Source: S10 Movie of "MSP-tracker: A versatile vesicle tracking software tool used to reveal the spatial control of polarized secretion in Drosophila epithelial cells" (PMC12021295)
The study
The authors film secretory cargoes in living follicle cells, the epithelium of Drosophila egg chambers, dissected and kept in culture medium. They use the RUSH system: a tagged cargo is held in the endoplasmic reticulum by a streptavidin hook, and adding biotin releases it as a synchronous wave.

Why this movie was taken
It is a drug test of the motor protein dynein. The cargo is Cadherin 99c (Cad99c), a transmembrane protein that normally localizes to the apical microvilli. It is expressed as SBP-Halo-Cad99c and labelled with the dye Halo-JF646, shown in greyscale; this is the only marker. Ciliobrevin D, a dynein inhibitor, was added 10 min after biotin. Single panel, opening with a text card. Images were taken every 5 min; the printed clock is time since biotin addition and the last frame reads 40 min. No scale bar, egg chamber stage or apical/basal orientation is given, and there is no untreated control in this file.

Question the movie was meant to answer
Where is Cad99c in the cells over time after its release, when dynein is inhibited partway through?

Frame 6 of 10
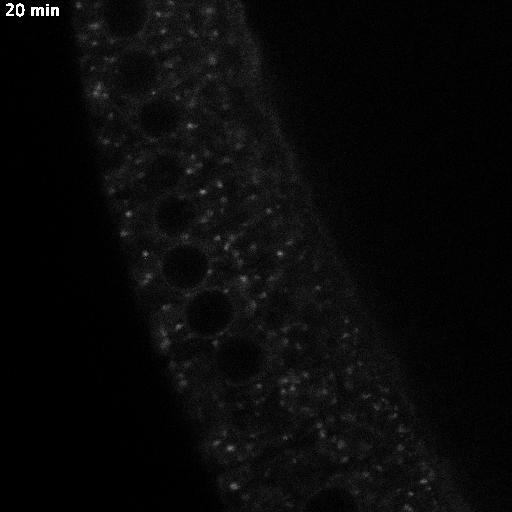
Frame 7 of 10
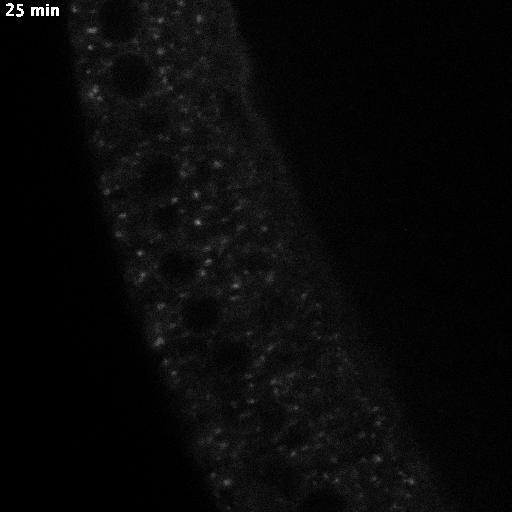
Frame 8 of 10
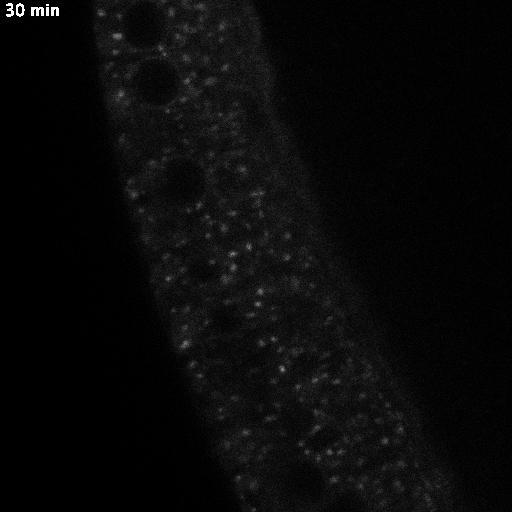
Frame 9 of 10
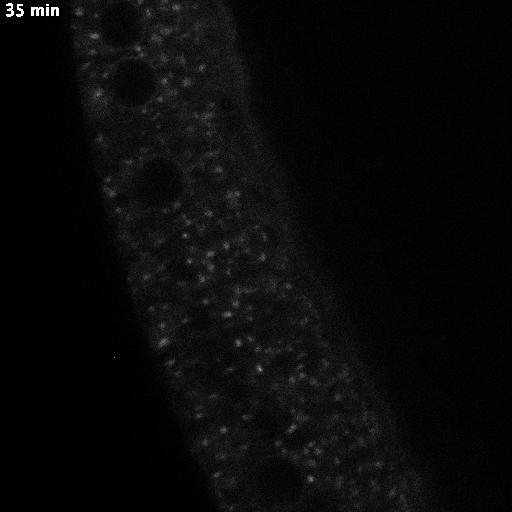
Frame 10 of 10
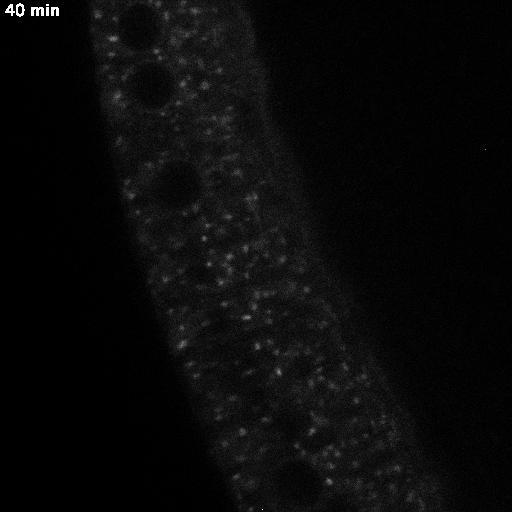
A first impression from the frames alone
Cargo-bearing puncta freeze almost completely, and the standstill sets in later than the delivery failure. Seen: with sheet drift allowed for, the notes match about half of the brightest deep-cytoplasm puncta over 20-25 min, about seven in ten of the brightest overall over 25-30 min, about nine in ten over 30-35 min and 97% over 35-40 min. About a third persist over five minutes in the study's untreated stage 9 cells. The missing apical line is already abnormal at 20 min, before the near-total standstill. Inference: there may be two effects, an early loss of apical transport and a later general arrest. The arrest could come from dynein-kinesin interdependence, resident Golgi units becoming the only loaded structures, or failing tissue health. Steadier focus late in the movie inflates the trend, and five-minute sampling misses fast carriers.

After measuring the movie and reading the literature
Trapped cargo sits still late after ciliobrevin
In one fly egg chamber given the dynein-blocking drug ciliobrevin D, the cargo-filled spots in the follicle cells hardly move by 30-40 minutes, most likely because they are Golgi stacks that cannot empty; whether they stop moving later than delivery fails cannot be told, because the picture also comes into steadier focus.

Tests that would decide whether a later arrest exists (fast imaging, z-stacks, Golgi marker, vehicle, washout) cannot be run on these files. All treated data are one movie.

In untreated stage 9 follicle cells Cad99c fills Golgi ministacks by about 10 min and forms a clear apical line by 18 min. In S10, with ciliobrevin D added at 10 min, no such line is visible by 40 min and spots remain on both sides of the nuclei. The first reader proposed that the spots then freeze, later than delivery fails.

The stillness is real. After registration 60 of the 60 brightest spots are found again at 30-35 and at 35-40 min, and 57 of 60 over the ten minutes from 30 to 40, against about a tenth for shifted positions. Fainter spots are somewhat less persistent, 0.80 and 0.91. The frames carry independent noise. An untreated chamber re-finds 0.45-0.67 in 10 of 10 pairs, higher than the third given in the notes but below the late treated values.

The late onset is not established. Similarity of the nuclear pattern, which reports how constant the optical plane is, climbs with persistence. The pair 25-35 min, inside the supposed frozen period but with a changed plane, is no better than 10-15 min. At matched plane similarity some excess remains, 0.66 late against 0.50 early, nearly all from the interval 25-30 min; longer pairs from 25 min lack it. Nor can I show prompt arrest: early treated and untreated values overlap or not according to detection settings. Untreated blocks of very high plane similarity are also persistent, 0.80.

The simplest biology is the authors' own: Cad99c stays in Golgi ministacks. Spot number is nearly flat after 15 min, as expected of stores that do not empty. Golgi identity is inferred here, and untreated Golgi markers in S3 were not fixed over five minutes, with drift a possible reason, so reduced stack motion may add to it. A general arrest would be a known kind of ciliobrevin effect: in cilia retrograde transport stops in minutes and anterograde by 30 min, and in axons both directions stop. Off-target action or failing health stays open.

Verdict: true late stillness in one movie, largely covered by the paper's Golgi trapping; the second phase is undemonstrated.

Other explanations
1. Real, later general arrest, with opposing motors lost second (about 0.2). For: the matched-focus residual; a review reports ciliobrevin blocks retrograde intraflagellar transport in 2-3 min and anterograde by 30 min, and both directions in axons. Against: rests almost wholly on one interval; 25-35 and 25-40 min pairs do not show it; fast carriers invisible at 5 min.
2. Immediate arrest hidden early by plane drift (compatible with the main account). For: with one setting early bright-spot persistence is 0.72-0.85 against 0.40-0.68 untreated. Against: with the first setting 0.63-0.70 overlaps untreated 0.45-0.67, and whole-image spot correlation overlaps too (0.50-0.55 against 0.41-0.60).
3. Failing tissue health or ATP loss (about 0.1). For: no vehicle control; thresholded tissue area falls about 10% from 15 to 40 min. Against: nuclei stay visible and mean brightness does not fall; there is no viability marker, so it stays open.
4. Ordinary persistence of spots in well-focused tissue (about 0.08). For: untreated S1 blocks above 0.95 plane similarity reach spot correlation 0.80 over 5 min (24 blocks). Against: treated 0.88-0.93 in blocks above 0.9, but the gap is small.
5. Duplicate frames, display or compression (about 0.02): excluded by independent noise and changing nuclear profiles.

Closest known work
PMC12021295 (source, opened in passages): same movie, Golgi retention stated; motion of the spots not measured.
PMC4491617 (opened in passages), the nearest for the timing: ciliobrevin review citing Ye 2013 (retrograde block at 2-3 min, anterograde by 30 min) and Sainath and Gallo 2014 (both directions lost for mitochondria, lysosomes and Golgi-derived vesicles). Same kind of staged or general arrest; differs in cilia and axons. Primary papers not opened.
PMC4021352 (opened in passages): depleting a dynein light intermediate chain leaves more static or short-moving secretory carriers in mammalian cells; differs in cargo step (ER to Golgi) and method.
PMC7090908 (abstract; opened in a check, no relevant passage): dynein block leaves Crumbs in Rab11 endosomes of follicle cells; same tissue, different compartment.
Khanal et al. 2018: known only through the source paper.
Left as new: only a number for how still the retained Cad99c spots are in one treated epithelium.

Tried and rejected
Raw phase correlation for drift replaced by spot registration. Duplicate-frame test negative. Automated apical-line ratio in S1 failed twice, missing a line plain to the eye; discarded, so the treated ratio has no positive control. S3 Golgi markers were too low (0.23) to serve as a clean stationary reference. Early arrest (treated above untreated before 25 min) depended on detection settings. S8 clips last about one minute and cannot be compared at 5 min; S2 viewed only.

